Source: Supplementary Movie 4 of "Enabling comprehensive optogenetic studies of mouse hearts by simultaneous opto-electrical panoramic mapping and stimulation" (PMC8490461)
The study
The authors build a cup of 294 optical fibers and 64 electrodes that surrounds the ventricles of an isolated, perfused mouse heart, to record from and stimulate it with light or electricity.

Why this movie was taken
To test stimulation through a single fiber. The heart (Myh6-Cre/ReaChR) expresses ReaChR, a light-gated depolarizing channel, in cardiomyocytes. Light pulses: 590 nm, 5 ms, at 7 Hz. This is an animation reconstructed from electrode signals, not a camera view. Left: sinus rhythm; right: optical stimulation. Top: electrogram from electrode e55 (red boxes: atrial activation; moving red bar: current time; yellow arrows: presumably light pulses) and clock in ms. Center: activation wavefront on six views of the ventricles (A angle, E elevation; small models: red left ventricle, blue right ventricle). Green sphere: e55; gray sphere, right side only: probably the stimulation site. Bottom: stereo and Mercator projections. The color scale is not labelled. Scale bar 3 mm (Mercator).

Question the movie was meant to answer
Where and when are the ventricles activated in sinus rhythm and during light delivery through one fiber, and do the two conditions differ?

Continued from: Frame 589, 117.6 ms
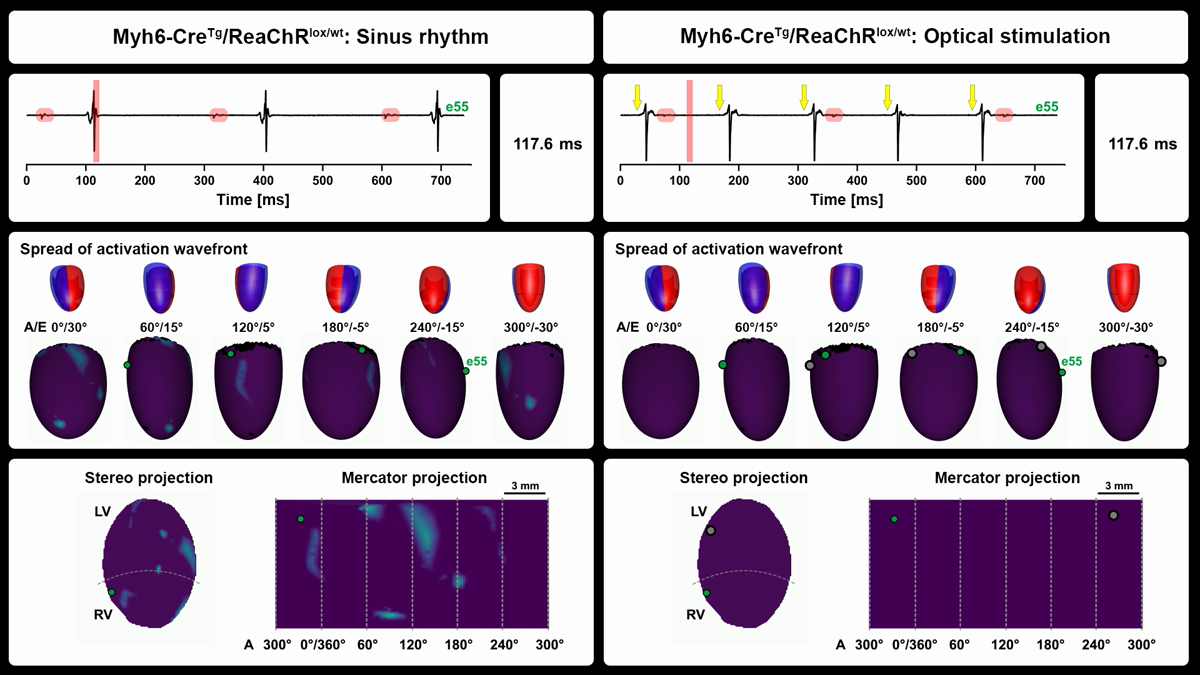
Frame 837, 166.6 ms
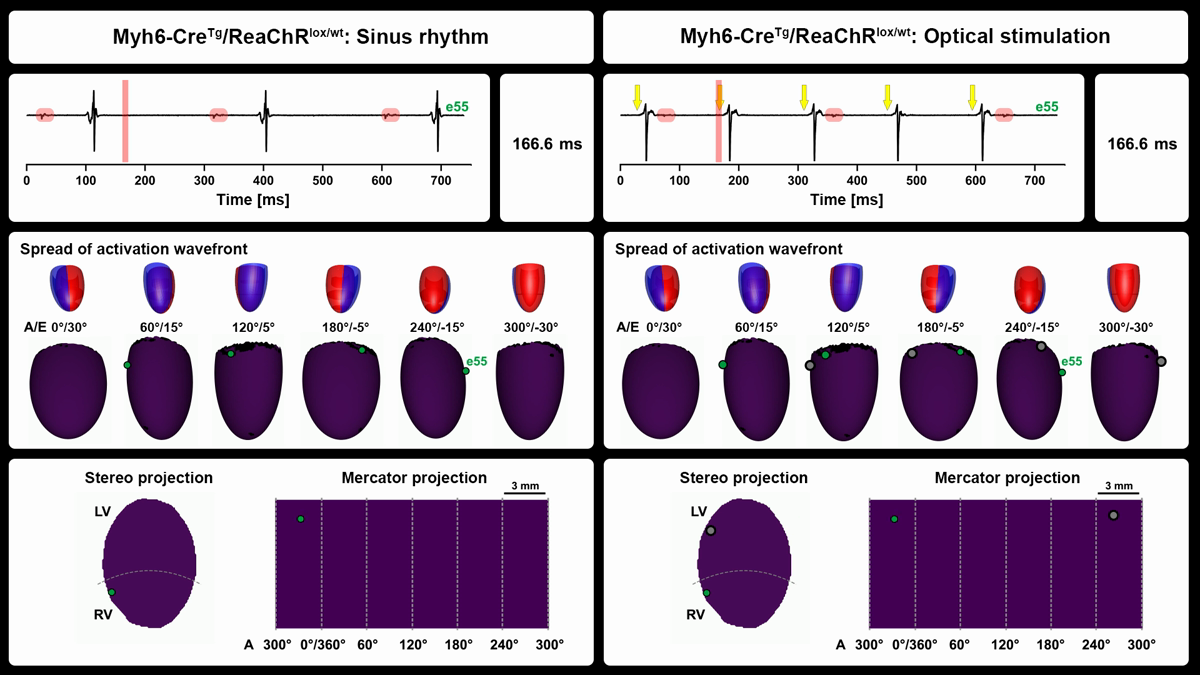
The ventricles are resting between beats in both conditions, and the light-paced heart is about to receive its second pulse. In sinus rhythm, the last remnants of front are gone by 126.0 ms and nothing follows, so the late pockets did not restart activation. These myocytes are probably repolarizing and regaining excitability, though the map shows only fronts.

On the paced side, the atrial beat near 75 ms has produced no ventricular response. The maps at 151.2 and 166.6 ms are empty and e55 stays flat past the 155 ms expected from the sinus AV interval. This supports the idea that the paced wave left the AV node refractory, but a longer AV delay overtaken by the next pulse would look similar.

The fiber site is still silent as the clock reaches the second presumed pulse, about 140 ms after the first. Its myocytes have probably recovered their sodium channels, since mouse ventricular refractory periods are much shorter than this interval.

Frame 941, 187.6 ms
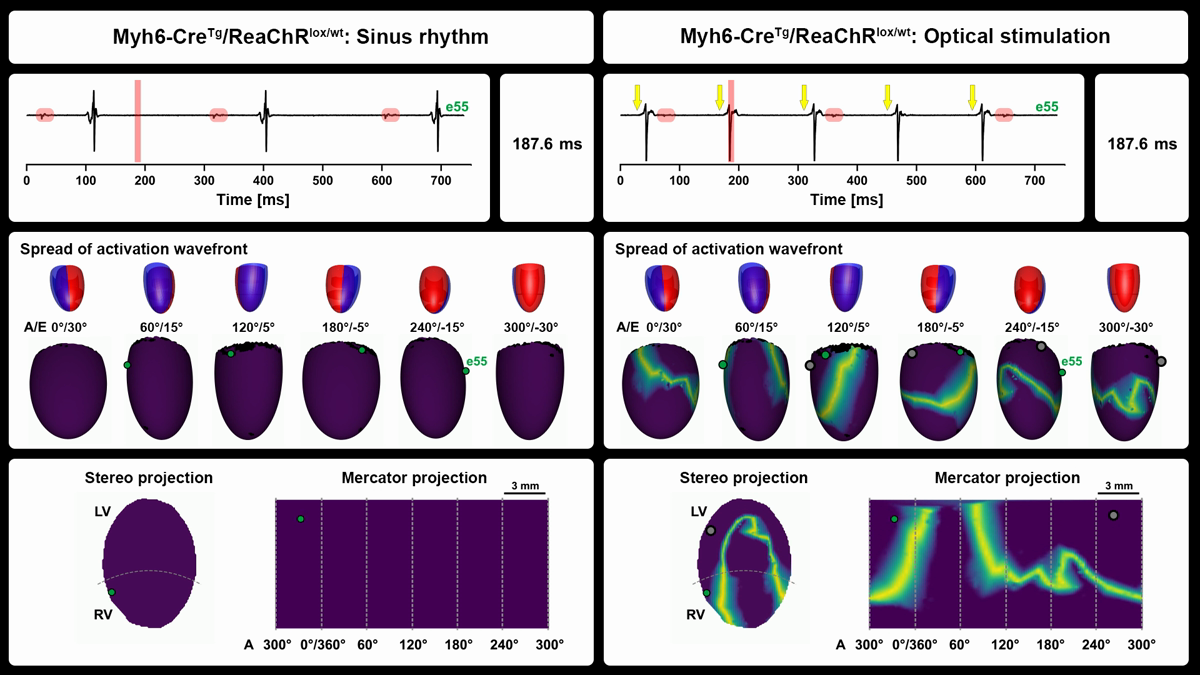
The second light pulse has captured the left ventricle again, so both pulses so far have each been followed by a beat from the fiber site. A faint signal appears beside the fiber site at 173.6 ms, about 5 ms after the pulse. By 177.8 ms it has become a broad basal front, and by 184.8 ms the wave has two limbs, one crossing e55 during its sharp negative deflection.

By 187.6 ms the limbs are closing on the right ventricular base, each having moved 1.6–1.9 mm in 2.8 ms (roughly 0.6–0.7 m/s), while the apical edge gained only about 0.7 mm. This repeats the first beat about 141 ms later and shows that excitability had recovered along the route traveled so far. The kinked, lagging left ventricular segment also returns, suggesting a fixed cause such as fiber orientation, locally slow conduction or electrode sampling, rather than tissue left refractory by chance.

The sinus-rhythm ventricles stay quiet, awaiting the next atrial beat.

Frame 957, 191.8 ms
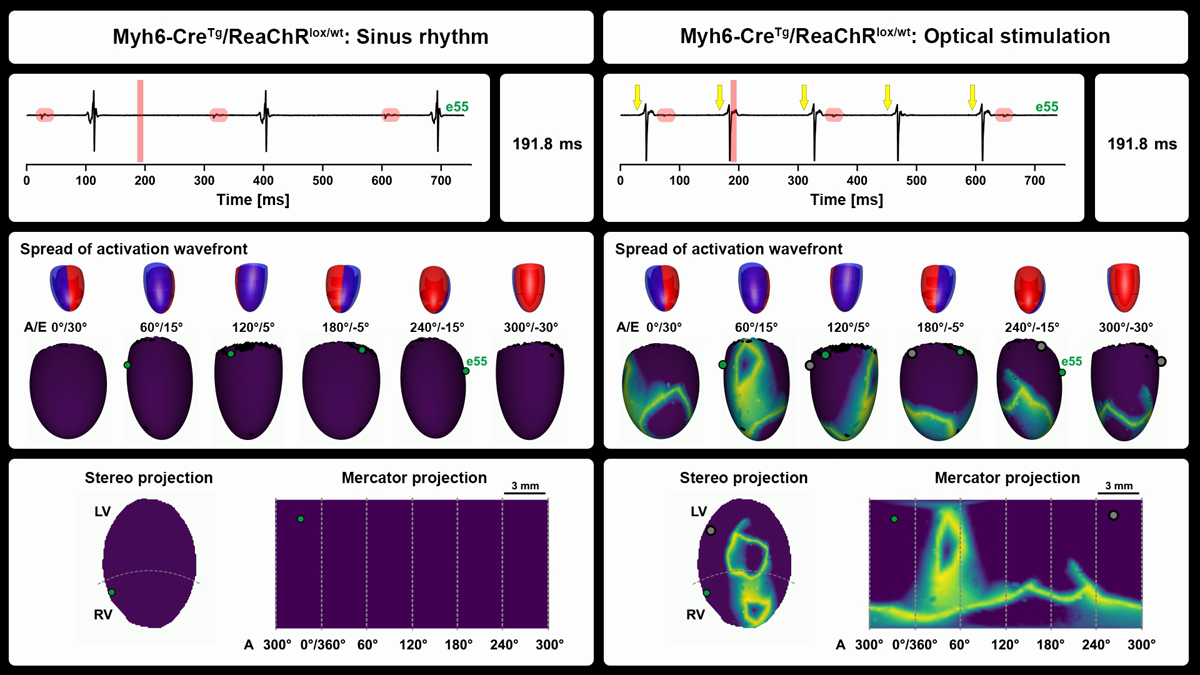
The two limbs of the second light-triggered wave have collided on the right ventricular free wall, again trapping an island of unfired myocardium. They join at the base by 190.4 ms. Lower down, faint signal spans roughly 4 mm between them by 189.0 ms and strengthens in place. Surface conduction at 0.5–0.7 m/s would cover only about 1 mm per 1.4 ms step, so excitation probably also reaches this thin wall from deeper muscle or Purkinje fibers. The same pattern in both beats makes random noise unlikely, but fixed interpolation between electrodes could still broaden it.

By 191.8 ms the island is a narrow remnant, and the front closes around the still unfired apex. The lagging left ventricular segment fades to a weak spur, consistent with delayed rather than lastingly blocked conduction. This sequence matches the first beat about 141 ms earlier, so the route is stable and the myocytes had recovered enough to conduct it. The sinus-rhythm ventricles remain quiet.

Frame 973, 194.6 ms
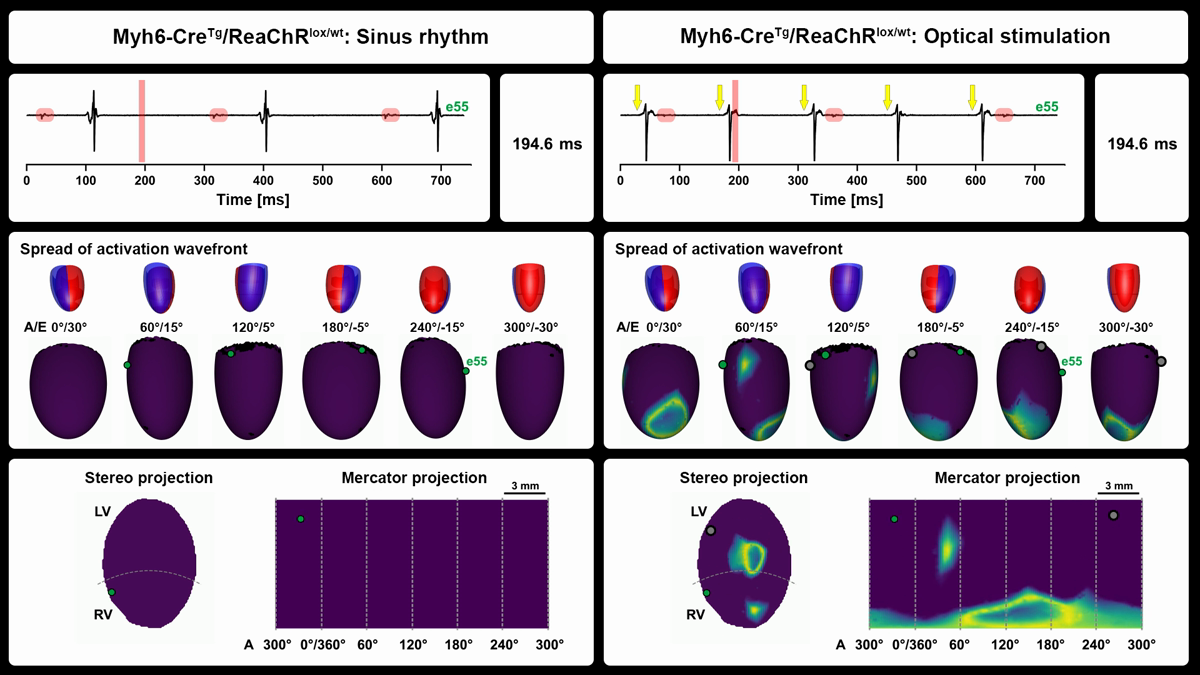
The second light-triggered beat is finishing: the right ventricular island has closed, and the apex is the last substantial region left to fire. Between 191.8 and 194.6 ms, the island's front contracts from a ring to a fading spot, as expected when waves from all sides meet and run into refractory neighbors. The broad signal that bridged the lower right ventricle fades in place, supporting nearly simultaneous activation there.

The apex closes unevenly. On one side, mainly left ventricular, the sharp front becomes a diffuse, weakening glow over several millimeters, while the remaining ring tightens off-center near the boundary between the ventricles. Deeper muscle or Purkinje fibers probably help excite the glowing area, though wide electrode spacing could blur a surface wave similarly.

The lagging left ventricular spur has disappeared without launching a new front, so delay rather than lasting block still fits. The sinus-rhythm ventricles remain quiet.

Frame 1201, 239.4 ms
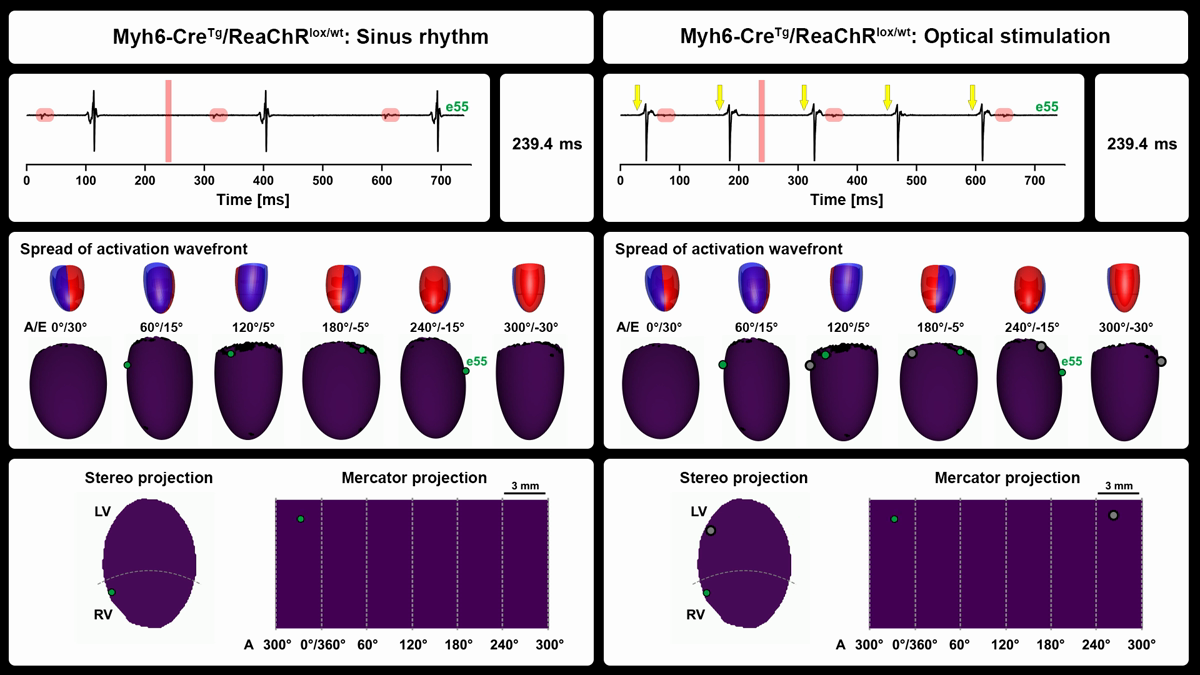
The second light-triggered beat has ended, and the ventricles are again between activations in both conditions. The apex, the last substantial region still firing at 194.6 ms, is finished by 201.6 ms, so this beat crossed the surface in about 21–28 ms from its first faint signal, much like the first. Nothing is active at 201.6 or 239.4 ms, and e55 stays flat between beats. This again fits colliding fronts running into refractory myocytes, with no sign of re-entry.

This time the atria give no marked response. After the first paced beat an atrial signal followed the e55 complex by about 30 ms; the equivalent moment, near 215 ms, has passed without one. If backward conduction reaches the atria, it probably failed on this beat, perhaps in a still-refractory AV node. An independent sinus rhythm of about 290 ms would leave the same gap, because two paced cycles last nearly as long.

The myocytes are probably recovering excitability before the next pulse, near 310 ms.

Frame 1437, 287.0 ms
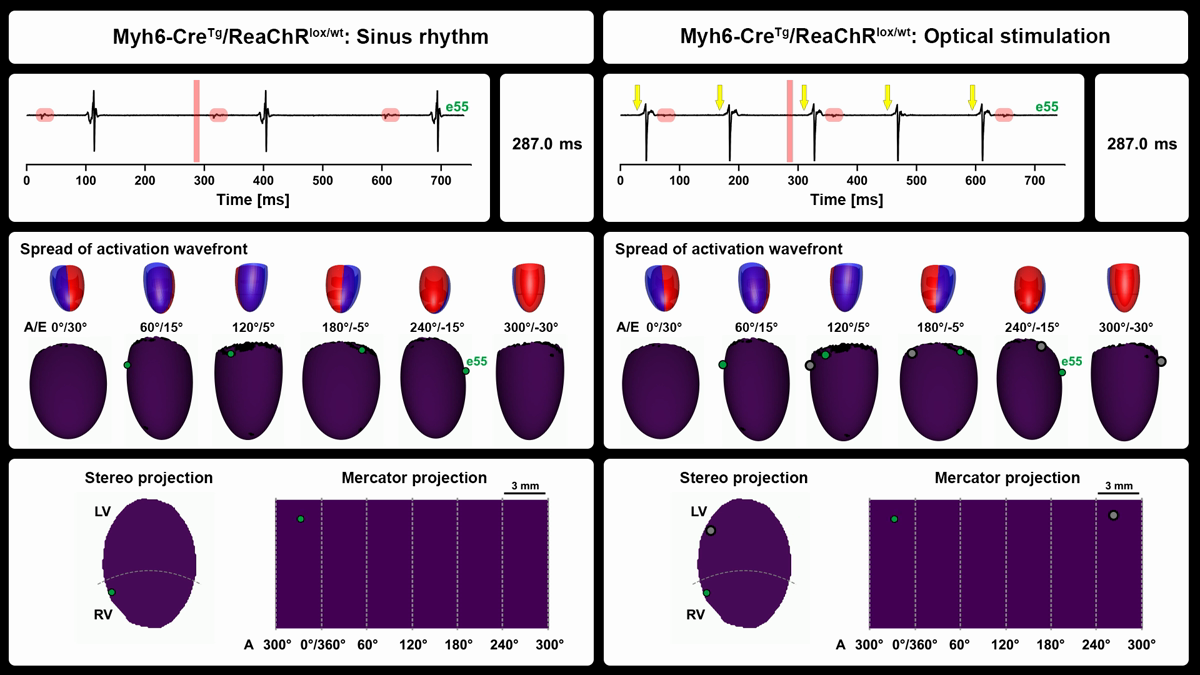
The ventricles stay at rest in both conditions, with no wavefront from 239.4 to 287.0 ms and a flat trace at e55. On the paced side, the fiber site is silent more than 110 ms after the second presumed pulse, so that pulse produced a single beat and no extra firing. This is informative because ReaChR closes slowly in other cells, over roughly a hundred milliseconds or more. Any lingering inward current in the lit patch is apparently too small to bring the myocytes back to threshold, probably because their resting potassium conductance and that of coupled, unlit neighbors hold the voltage down.

The sinus-rhythm ventricles have been quiet for about 160 ms since their last front disappeared, with no ectopic beat. They are probably fully excitable but have no drive of their own until the next atrial activation, marked near 320 ms. The paced ventricles await light near 310 ms.

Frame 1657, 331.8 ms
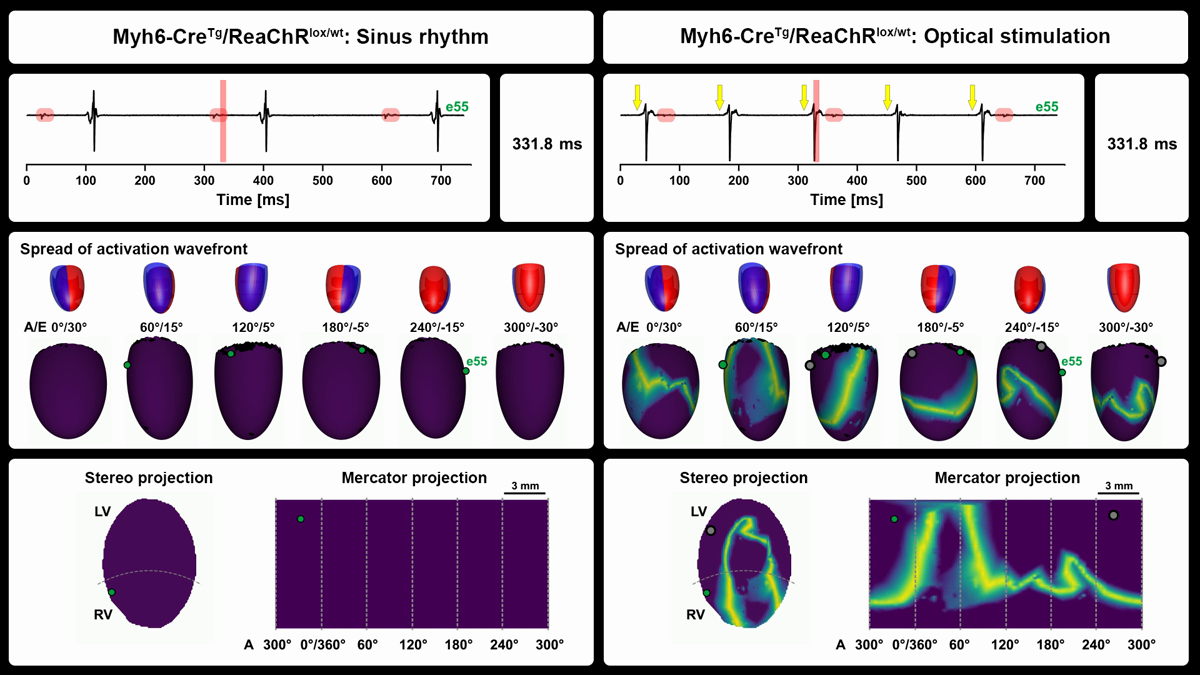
The third light pulse has captured the left ventricle, so the fiber site has recovered from two paced beats and ReaChR still brings its myocytes to threshold. Faint signal appears beside the fiber at 316.4 ms, about 5 ms after the presumed pulse and 143 ms after the same stage of the second beat.

By 323.4 ms the front already reaches several millimeters around the base on the side away from e55, but much less toward e55, so early spread is lopsided, perhaps through fiber orientation or Purkinje recruitment. Thereafter both basal limbs advance about 5 mm in 8.4 ms (roughly 0.6 m/s), while the apical edge moves about half as fast, fitting anisotropic coupling.

At 331.8 ms the limbs flank an unfired right ventricular strip, diffuse signal again appears below it, and the lagging left ventricular segment returns. This third repetition favors fixed tissue properties or electrode sampling over chance.

In sinus rhythm the atria have fired near 320 ms; the quiet ventricles await AV conduction.

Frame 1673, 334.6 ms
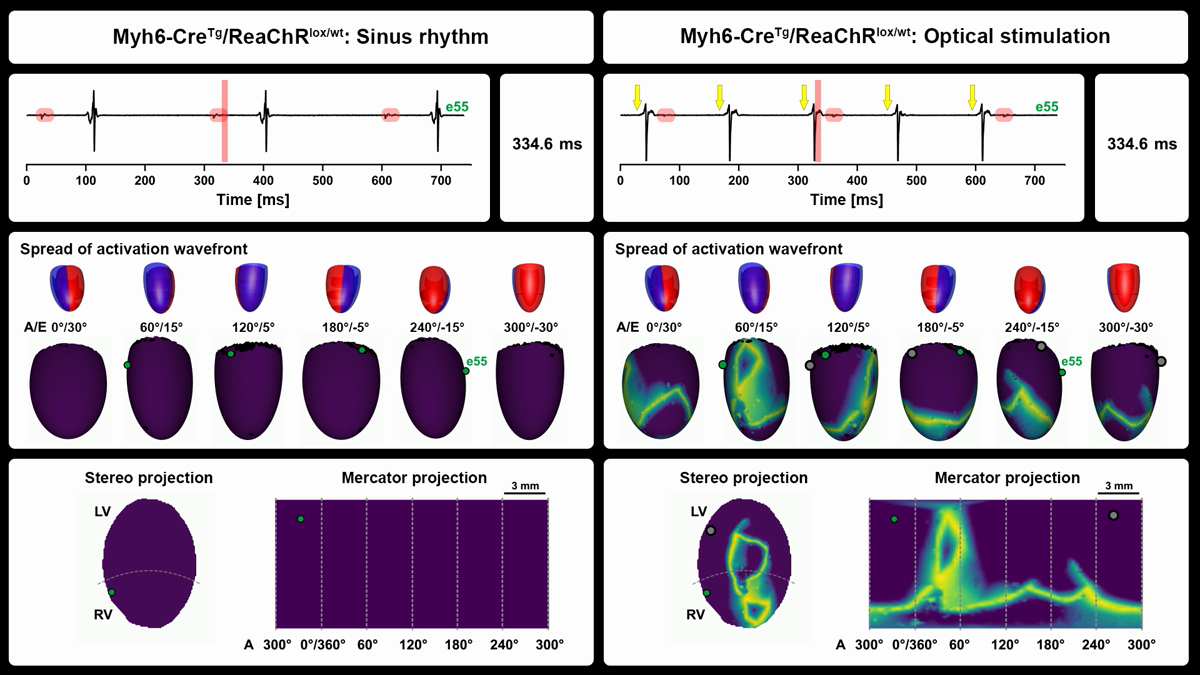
The two limbs of the third light-triggered wave have collided on the right ventricular free wall, again enclosing an unfired island, 283 ms (two pacing cycles) after the first beat reached this stage. Mid-wall, the gap narrows from about 4 to 2 mm in 2.8 ms, so each limb moves at roughly 0.4 m/s, within reach of gap-junction conduction. Lower down, weak signal spanning several millimeters strengthens nearly in place within 1.4 ms and seals the island from below, too fast for those limbs alone. Excitation from deeper muscle or Purkinje fibers again fits, with interpolation as the alternative.

A continuous front now surrounds the unfired apex. On its left ventricular side, diffuse signal already reaches ahead of the sharp edge, perhaps an early form of the apical glow seen at 194.6 ms. The lagging left ventricular spur fades without starting a new front, supporting delay rather than lasting block.

The sinus-rhythm ventricles remain quiet, about 15 ms after atrial activation, consistent with AV delay.

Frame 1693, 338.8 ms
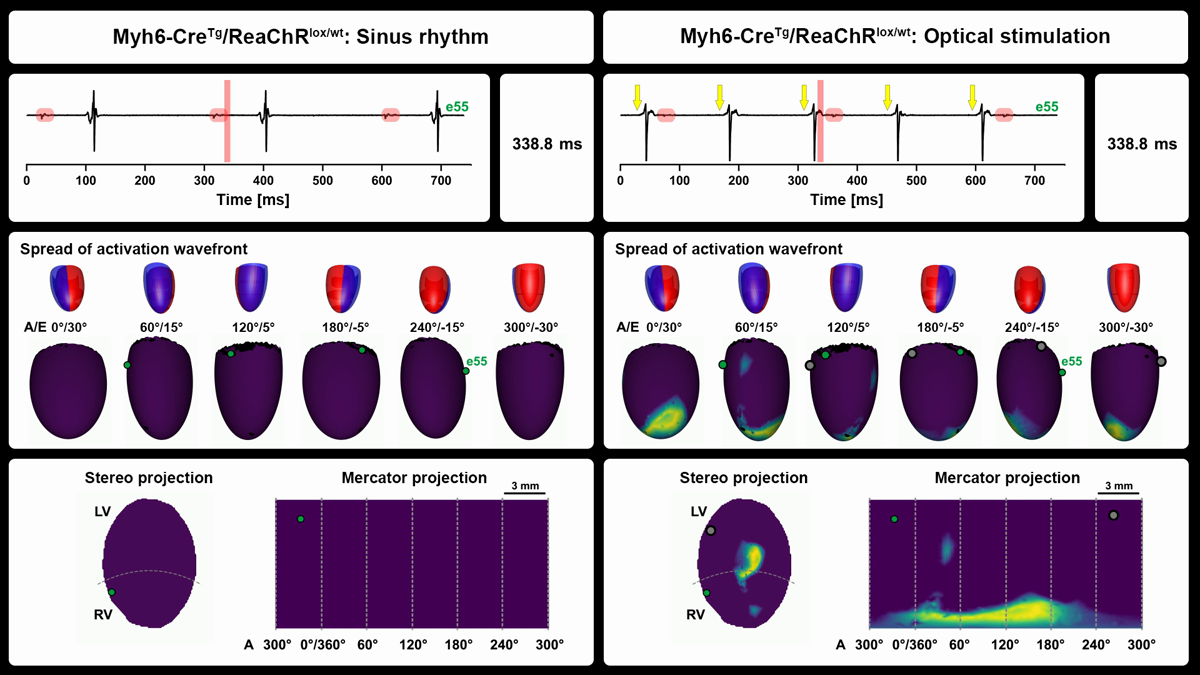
The third light-triggered beat is ending where the wave must travel farthest from the fiber: in the right ventricular island and at the apex. The island's ring of front shrinks by 336.0 ms, becomes a spot by 337.4 ms and is only a faint trace by 338.8 ms, so converging fronts have met and run into refractory myocytes. The signal bridging the lower right ventricle fades in place, again suggesting nearly simultaneous activation there.

At the apex, the left ventricular glow spreads and then fades, while the remaining ring tightens and fills into one patch, mainly on the left ventricular side of the boundary. Colliding surface waves could explain this, with excitation from deeper muscle probably helping, though interpolation would also fill a small ring. The stage at 337.4 ms closely matches the second beat at 194.6 ms, 143 ms earlier, so the final sequence repeats too.

The lagging left ventricular spur is gone without launching a front. The sinus-rhythm ventricles remain quiet, within the AV delay.

